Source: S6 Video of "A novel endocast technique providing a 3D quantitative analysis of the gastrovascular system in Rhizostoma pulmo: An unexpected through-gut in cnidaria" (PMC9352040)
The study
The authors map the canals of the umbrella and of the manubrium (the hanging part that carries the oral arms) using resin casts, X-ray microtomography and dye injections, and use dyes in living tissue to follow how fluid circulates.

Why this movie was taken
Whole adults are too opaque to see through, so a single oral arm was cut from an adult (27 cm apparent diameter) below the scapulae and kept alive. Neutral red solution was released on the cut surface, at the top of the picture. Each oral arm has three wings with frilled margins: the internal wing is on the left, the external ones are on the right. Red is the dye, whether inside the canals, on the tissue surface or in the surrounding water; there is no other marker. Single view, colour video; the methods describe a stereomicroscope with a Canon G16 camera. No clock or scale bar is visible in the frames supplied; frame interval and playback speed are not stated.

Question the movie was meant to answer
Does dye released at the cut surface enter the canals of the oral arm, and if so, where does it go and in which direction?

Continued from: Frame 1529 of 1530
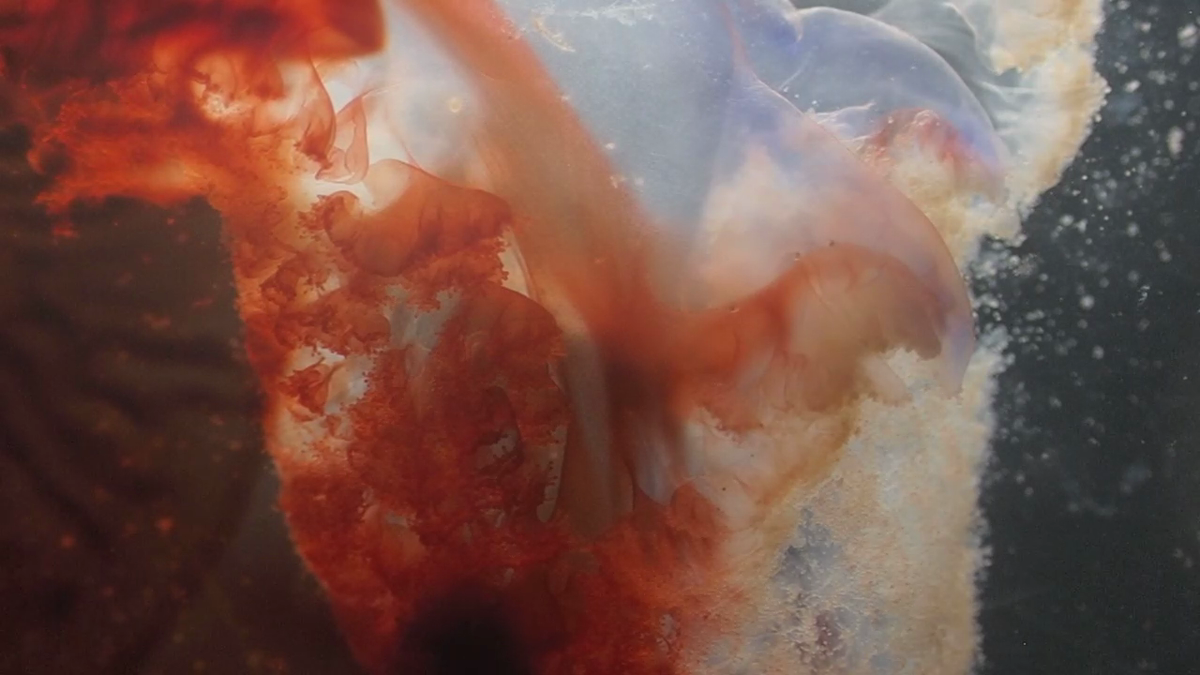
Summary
Canals lined by gastrodermis run through the mesoglea of each *Rhizostoma* oral arm and connect the stomach with small openings along the frilled wings. Here, neutral red made part of that network visible. At frame 1 the internal wing was already heavily dyed, and concentrated dye filled the upper end of a pale oblique canal. That front ran most of the way down the canal by frame 193, and by frame 381 it had reached a bend and turned toward the external wing. From 381 to 913 the wing filled along a fine line and finer channels beneath it, while dye also extended toward the arm tip. Meanwhile the rear of the pulse followed down the canal, at about two thirds of the front's speed, and left paler fluid behind. After 913 the wing front slowed; from 1297 the curved fold gained colour but its edge barely moved. Dye uptake by cells may explain some late darkening.

In the upper canal the pulse kept to the outer lane, and the inner lane never changed. In another recording of the same arm, particles move toward the cut in an inner lane while others move tipward nearer the outer wall. Release pressure or dye weight alone would not easily drive opposite flows side by side, so gastrodermal cilia are the likelier drive. Earlier work on this species, as reported for *Cotylorhiza* (PMC12617847), also describes outflow in the outermost part of the canal and true hemi-canals.

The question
Largely answered for entry and direction. Dye from the cut end enters a canal and travels outward: the front descends in frames 1–381, turns into the external wing by 381, and goes deeper into that wing until about 1300. A branch toward the tip fills from about 545 onward. This shows that the route can carry fluid away from the stomach side in a cut arm; it does not by itself establish normal flow in an intact animal. No directed plume leaves the external frills, so discharge there is not shown. The internal wing was stained before the sequence began and dyed water spreads over its upper frills from about frame 820, so the direction of flow there remains unresolved.

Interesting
1. The internal and external wings label very differently. If the inner lane carries inflow, the internal frills could be taking up the dyed water beside them; they could also have been stained only on the surface. Confidence is low. Dye offered only at the internal frills, with clean water at the cut and particles tracking currents at both margins, would separate these.

2. Dye appears beside the frills of the upper external wing between frames 721 and 913 and keeps strengthening, joined to the main branch by a faint tint that spreads roughly outward. It probably marks a side branch of the same supply. The labelling is fairly certain, its exact route is not. Injecting canals individually and then scanning the same arm by microtomography would trace it.

3. A gap among the lower external frills turns purplish after about frame 1150. It may be the first dye to reach, or leave, the external openings, or dyed water lying behind the arm. Confidence is low. A longer recording at higher magnification, with particles beside those frills and clean water behind the arm, would show whether fluid emerges.

